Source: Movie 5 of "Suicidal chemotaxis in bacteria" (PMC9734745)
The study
The authors grow surface-attached Pseudomonas aeruginosa in dual-inlet microfluidic channels, set up steady antibiotic gradients across the channel, and track cells moving by twitching (pulling themselves over the surface with pili).

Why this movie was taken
It follows a reporter strain, PAO1 with the mNeonGreen gene inserted after the last gene of the pyocin R2 operon. Pyocins are bacteriocins, toxins that kill other bacteria. Cells in brightfield appear grey to white; green is mNeonGreen and reports pyocin R2 expression; red is propidium iodide, in the medium from both inlets, which stains DNA released when cells lyse. Single panel. Labels mark tryptone broth (TB) in the upper part and TB plus ciprofloxacin at 10 times the minimum inhibitory concentration in the lower part, so the drug concentration rises from top to bottom. Medium flows along the channel, at right angles to the gradient. Fluorescence was taken every 10 min; the printed clock runs from 0 to 690 min. Scale bar 100 µm.

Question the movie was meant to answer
How do cell position and movement, the green reporter and the red dye signal vary over time and across the gradient?

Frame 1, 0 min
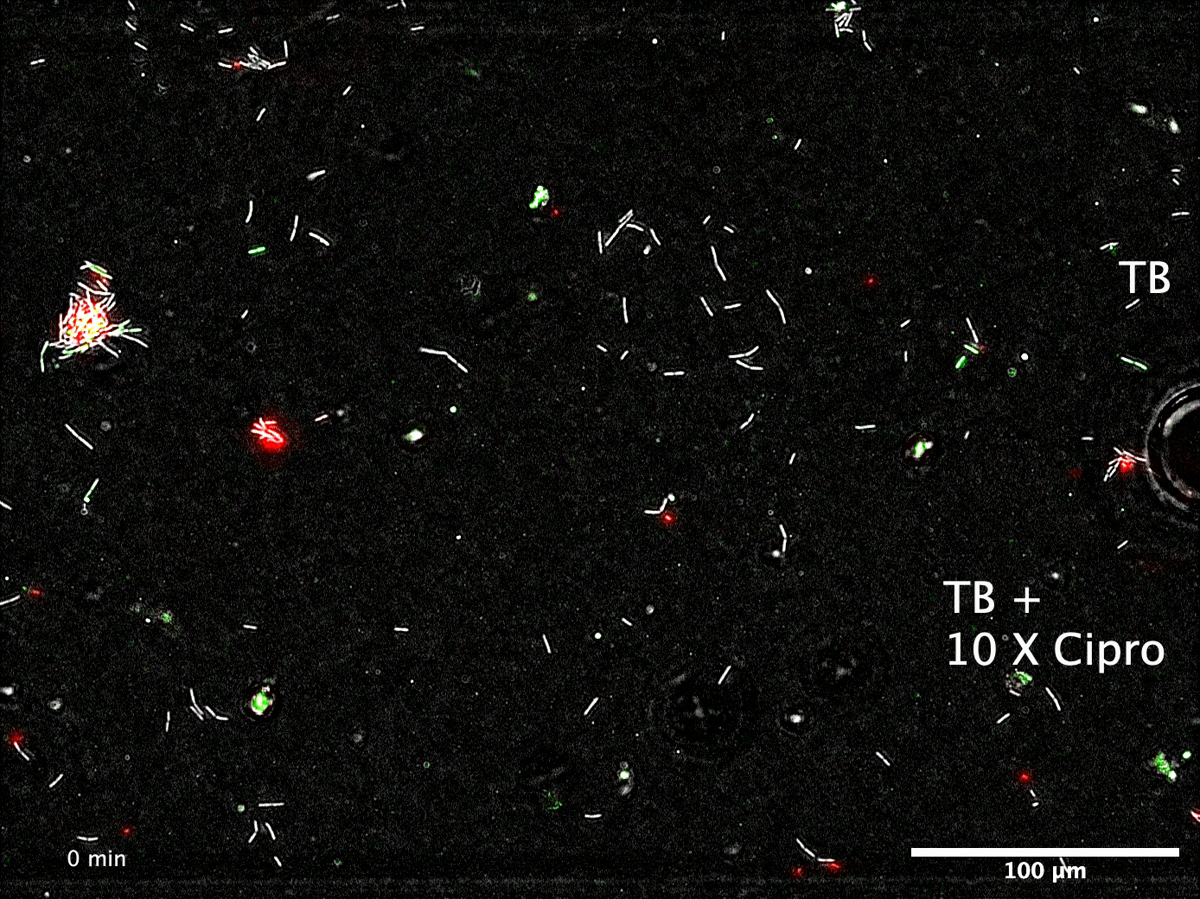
Surface-attached *Pseudomonas aeruginosa* cells move by twitching: they extend type IV pili, anchor the tips and retract them to drag themselves along. From other work, ciprofloxacin traps gyrase and topoisomerase IV on DNA, causing breaks. Damage activates RecA, which makes the repressor PrtR cleave itself; the activator PrtN is then made and switches on the pyocin genes [PMC8609362]. R2 pyocin is a phage-tail-like particle that punctures the membranes of susceptible bacteria. Because it is not secreted, its producer must lyse to release it, spilling DNA that propidium iodide can stain. The experiment therefore asks whether cells in rising drug move up or down the gradient, induce pyocin, and die, and in what order.

At the start, the population is sparse, mostly single rods and recently divided pairs or short chains, with no obvious bias in number across the channel. Most cells show little mNeonGreen, so the operon is largely off, although a few rods already express it, probably from sporadic spontaneous damage. A few bright, irregular clumps lack a rod shape and are probably debris rather than expressing cells. One dense cluster on the low-drug side combines reporter-positive cells with strong propidium iodide signal, and a smaller group nearby is also stained, so some lysis preceded filming. These signals do not follow the gradient, giving a baseline for drug-driven change. Movement cannot be judged from one frame.

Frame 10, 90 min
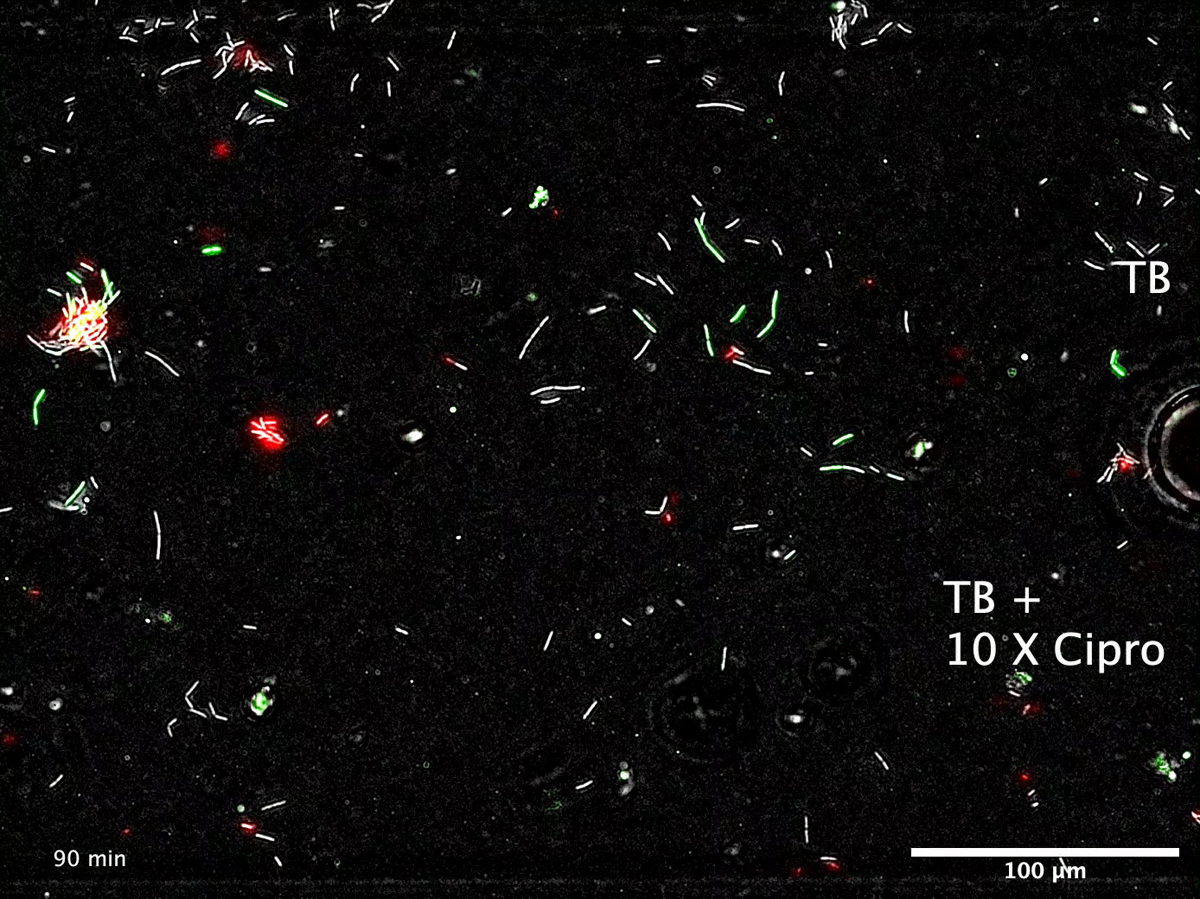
The gradient is now sorting the population by dose. On the low-drug side, cells keep growing and dividing, and short rods accumulate at the channel edge. In the middle, cells lengthen and many switch on mNeonGreen, indicating pyocin R2 induction alongside a division block, probably through the SOS inhibitor SulA acting on FtsZ. Nearest the drug source, many rods hardly grow or move and stay reporter-dark, probably because heavily poisoned DNA prevents growth and transcription; lack of signal there does not mean lack of damage.

Near the large cluster, two reporter-positive cells disappear, one by 60 min and one by 90 min, and diffuse propidium iodide clouds appear in their place, so expression precedes lysis, consistent with pyocin release. The first cloud fades as its DNA disperses. Mid-channel cells reposition, but no net direction is clear yet: steps toward and away from the drug are not clearly unequal.

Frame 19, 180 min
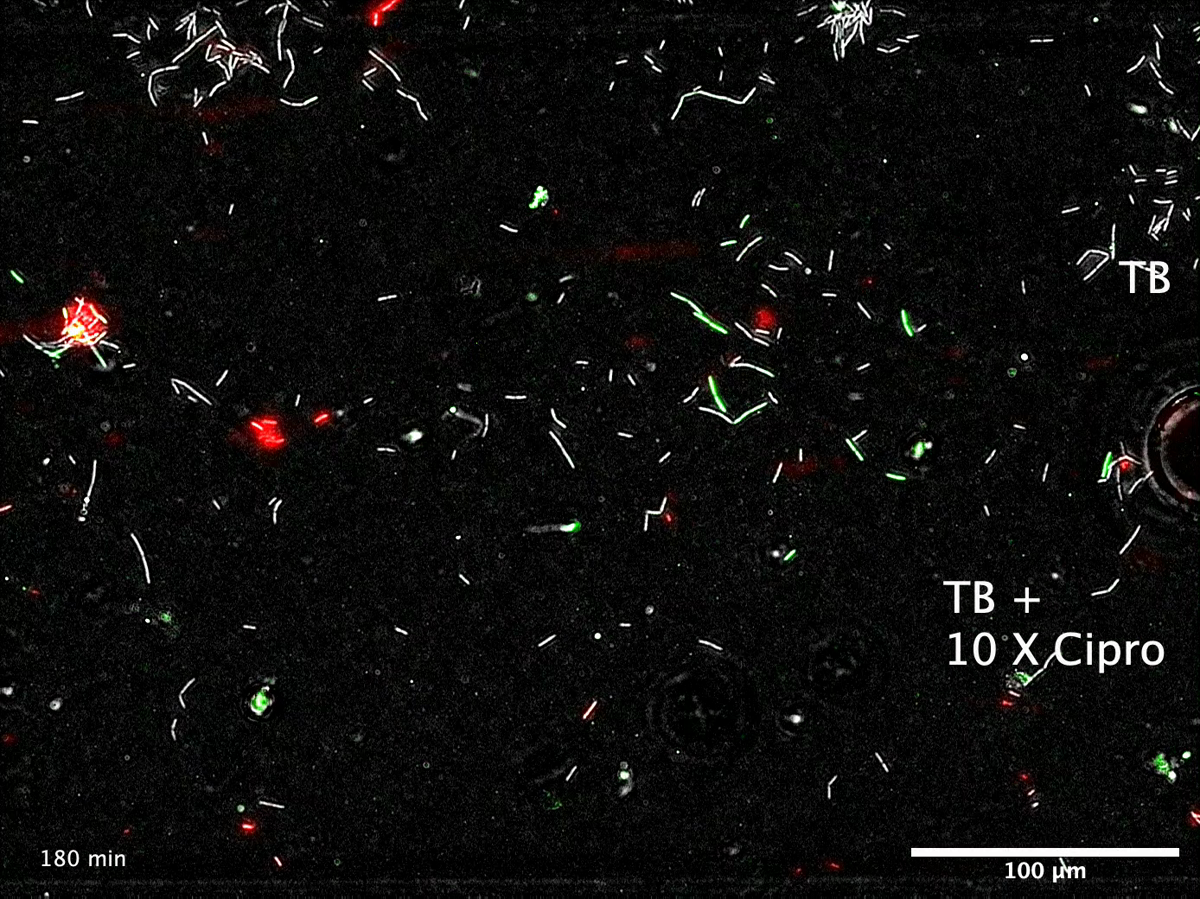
Mid-channel cells are now completing the sequence from induction to lysis. Several mNeonGreen-positive rods vanish, each leaving a diffuse propidium iodide cloud at its last position. One elongated cell that began to brighten about 40 min before is replaced by a cloud between 100 and 110 min; another, which has brightened for about two hours, goes the same way between 170 and 180 min. The build-up is slow and variable, but the loss takes no more than one 10-min interval. Such abrupt loss suggests cell-wall failure, probably driven by the pyocin cluster's holin and endolysin [PMC8609362], which would free R2 particles along with DNA. Older clouds stretch along the channel, mostly away from the pillar, as flow carries the DNA downstream.

Neighbouring cells that were dark or dim now brighten, so induction is staggered, probably reflecting differing damage. Short rods persist among the filaments, so the division block I described mid-channel is not uniform.

On the low-drug side, microcolonies expand, although some cells filament. Near the source, one reporter-dark rod takes up propidium iodide while keeping its shape, suggesting membrane failure without explosive lysis. Movement has become directional just on the low-drug side of the midline: of the cells there that shift between frames, about twice as many step toward the drug as away (81 against 39), while cells at the low-drug edge show no preference.

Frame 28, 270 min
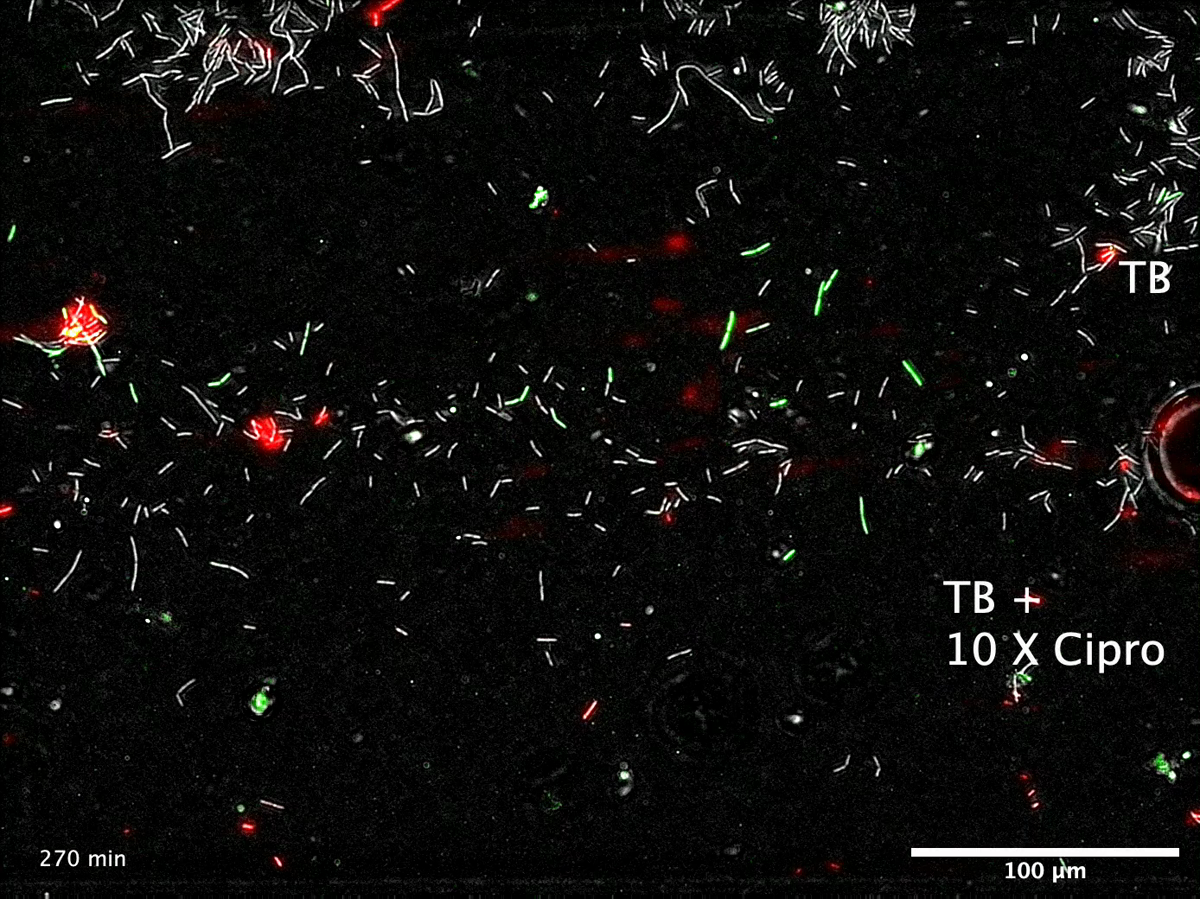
A band of short, mostly reporter-dark rods now occupies mid-channel, while the region between it and the low-drug microcolonies remains sparse. Division probably contributes, but so may arrival by twitching or attachment from the flow, since a few rods appear more than 10 µm from any earlier cell. The rods' darkness fits recent arrival or a lag before induction.

Cell tracks now show movement biased up the gradient. Of the cells that shift between frames on the low-drug side of the midline, 90 steps go toward the drug and 32 away, and the bias is similar on its drug side (70 against 32). Two cells show that induction does not stop this. One long rod crosses an older DNA cloud and travels about 34 µm toward the drug between 240 and 270 min, roughly 1 µm per minute, as its mNeonGreen rises from undetectable to clear. Another, brightening over the same period, creeps about 15 µm the same way. Induced, damaged cells can therefore still pull themselves into more drug.

Lysis continues in turn: bright mid-channel rods vanish beside new propidium iodide clouds, then a formerly dim neighbour induces and is later lost. Low-drug microcolonies keep expanding, but one on their margin gains a new propidium iodide focus from 250 min and nearby expressing cells, so death and induction also occur there. Near the source, the few dark rods change little.

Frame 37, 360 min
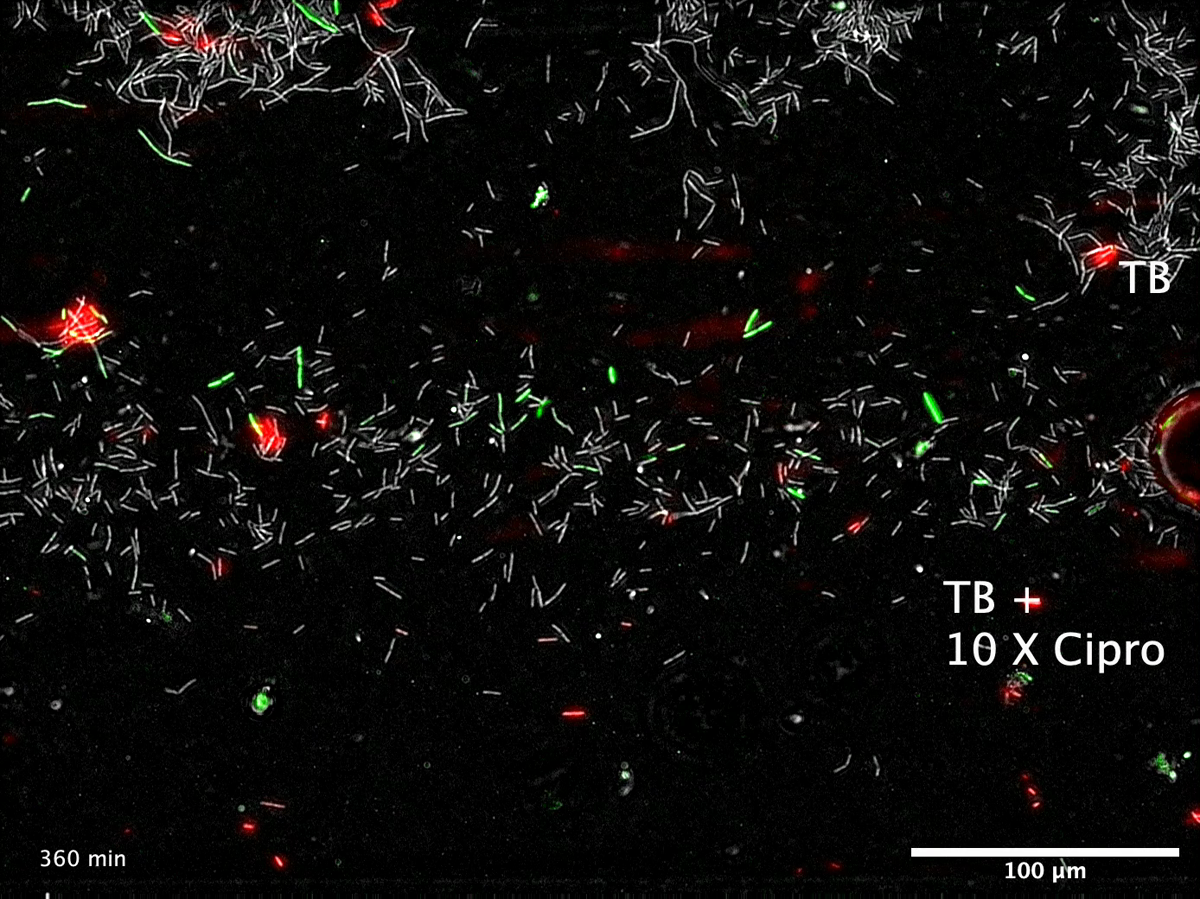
The mid-channel band has become a dense belt of short, mostly reporter-dark rods, ending fairly sharply toward the drug. Its cell-covered area rises about two- to threefold since 270 min, against about 1.6-fold for the microcolonies at low drug. Faster filling at a more harmful dose suggests arrivals from elsewhere, by twitching or attachment from flow, adding to division. The drug-side limit may mark where poisoned cells slow or die.

The expressing rod that entered the drug side keeps going, covering about 26 µm from 270 to 320 min, then slowing as it brightens. It is gone by 350 min, when a faint propidium iodide cloud appears about 18 µm downstream at the same level in the gradient. That is where flow would carry its DNA, so it probably lysed there. It is not alone: among expressing cells that shift between frames, 24 steps go toward the drug and 8 away, so induced cells share the up-gradient bias.

Above the belt, a long-bright pair is lost one cell at a time, each leaving propidium iodide-stained DNA. Another expressing rod keeps accumulating mNeonGreen; it looks thicker, but its brightfield outline stays about 1 µm wide, so the thickness is glow from a brighter cell rather than swelling. Inside the belt, scattered rods are now inducing. The low-drug microcolonies expand with expressing filaments at their margins, and expressing cells there are replaced by a transient cloud within 10 min.

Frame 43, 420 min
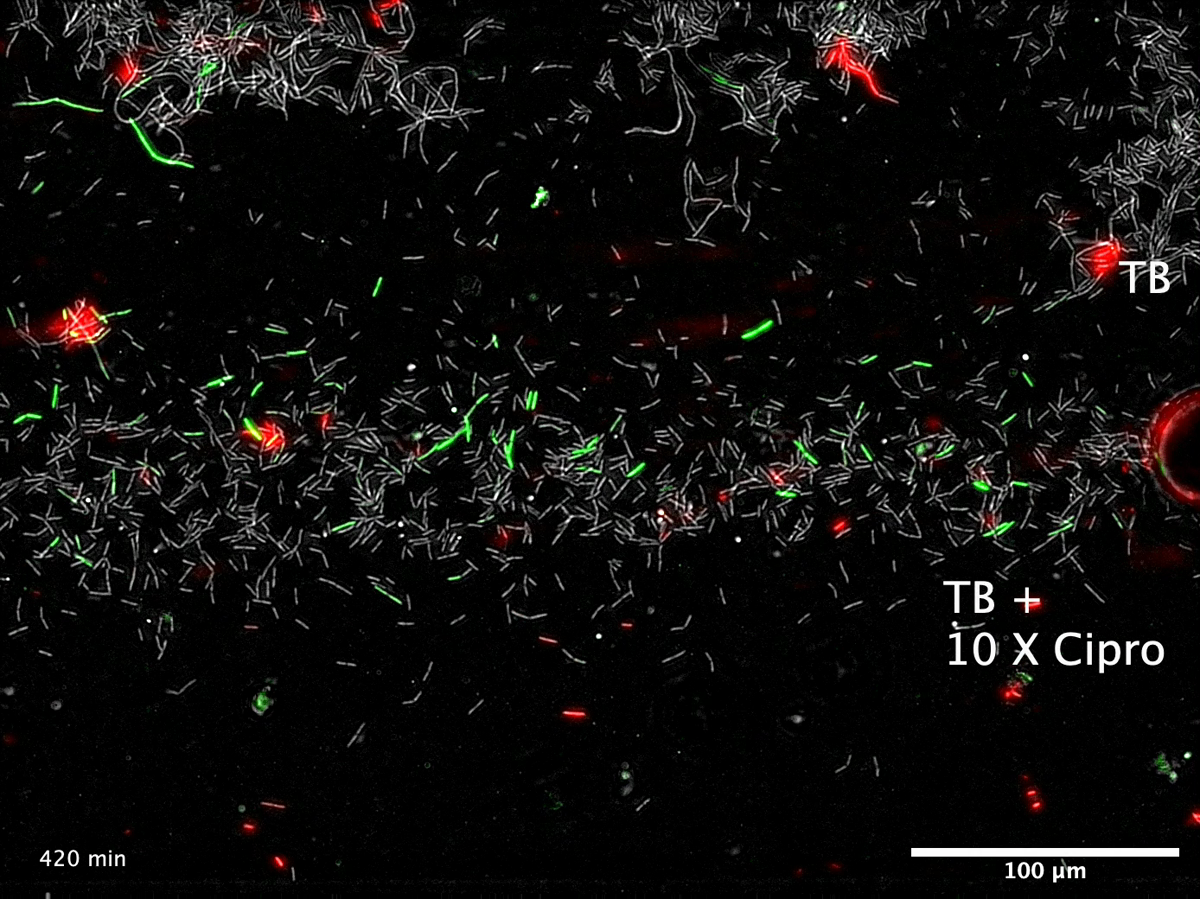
The mid-channel belt is thickening and spreading toward the drug: its sparse leading edge moves roughly 10–20 µm up-gradient, and a few dark rods now lie farther out. The drug-side limit I described is therefore not a fixed barrier. Twitching contributes, since expressing cells that shift between frames step toward the drug about three times as often as away (29 against 9), but division and new attachment may add to the advance. More belt cells have switched on mNeonGreen, many still short, so induction does not require obvious filamentation. It probably follows accumulating DNA damage after they settle.

The very bright rod above the belt stays intact for most of the hour, then gives way to a small propidium iodide cloud within 10 min, after nearly three hours of accumulating reporter. Its brightfield width does not grow beforehand, so wall failure is sudden rather than gradual. That fits other work, in which cells round up within seconds and mostly burst within a minute [PMC4834629], too fast to catch here. An expressing cell near the low-drug microcolony is lost just as quickly, leaving a brief cloud.

At another low-drug microcolony, a patch of propidium iodide appears by 380 min, then the stain runs outward along a long reporter-dark filament that keeps its shape. The filament is stained along most of its length by 410 min while its far end is still clear, so it fails progressively rather than exploding. A nearby expressing filament brightens but remains intact.

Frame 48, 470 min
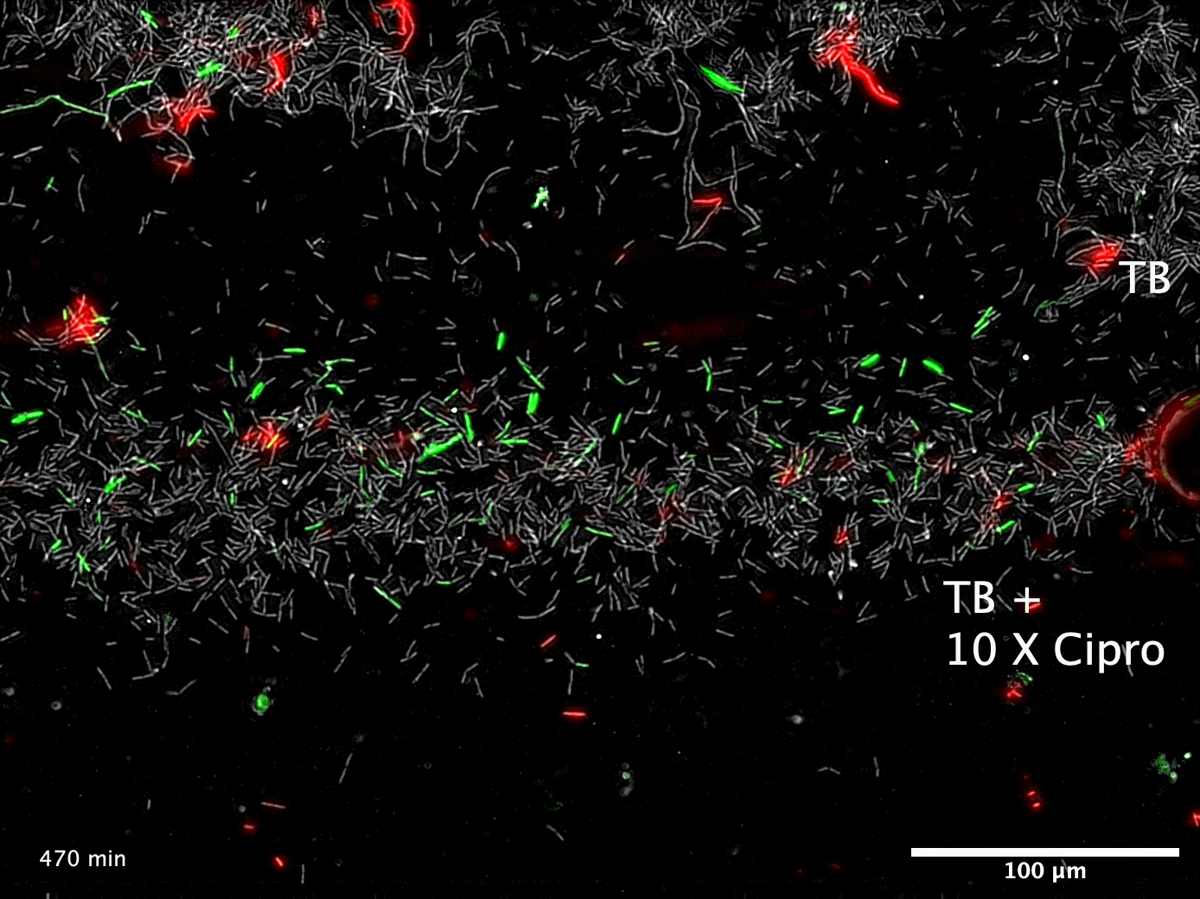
Pyocin-expressing cells are now reaching lysis together on the belt's low-drug flank and at a low-drug microcolony margin. The bright filament I left intact there holds through 440 min, then is lost by 450 min as propidium iodide-stained DNA appears along its former site. Several very bright rods above and within the belt also vanish within 10 min each, mostly beside faint, fading clouds, while neighbours brighten in turn.

The belt becomes denser, and its sparse drug-side edge advances by roughly another 10 µm. Its brightest cells concentrate on the low-drug flank, whereas drug-side cells are mostly short and reporter-dark. Those dark cells may have arrived recently or be too poisoned to express; these frames cannot separate the two.

A reporter-dark filament between the microcolonies and belt gradually takes up propidium iodide while keeping its shape, so slow membrane failure without visible pyocin induction also occurs at low drug. Near the source, little changes.

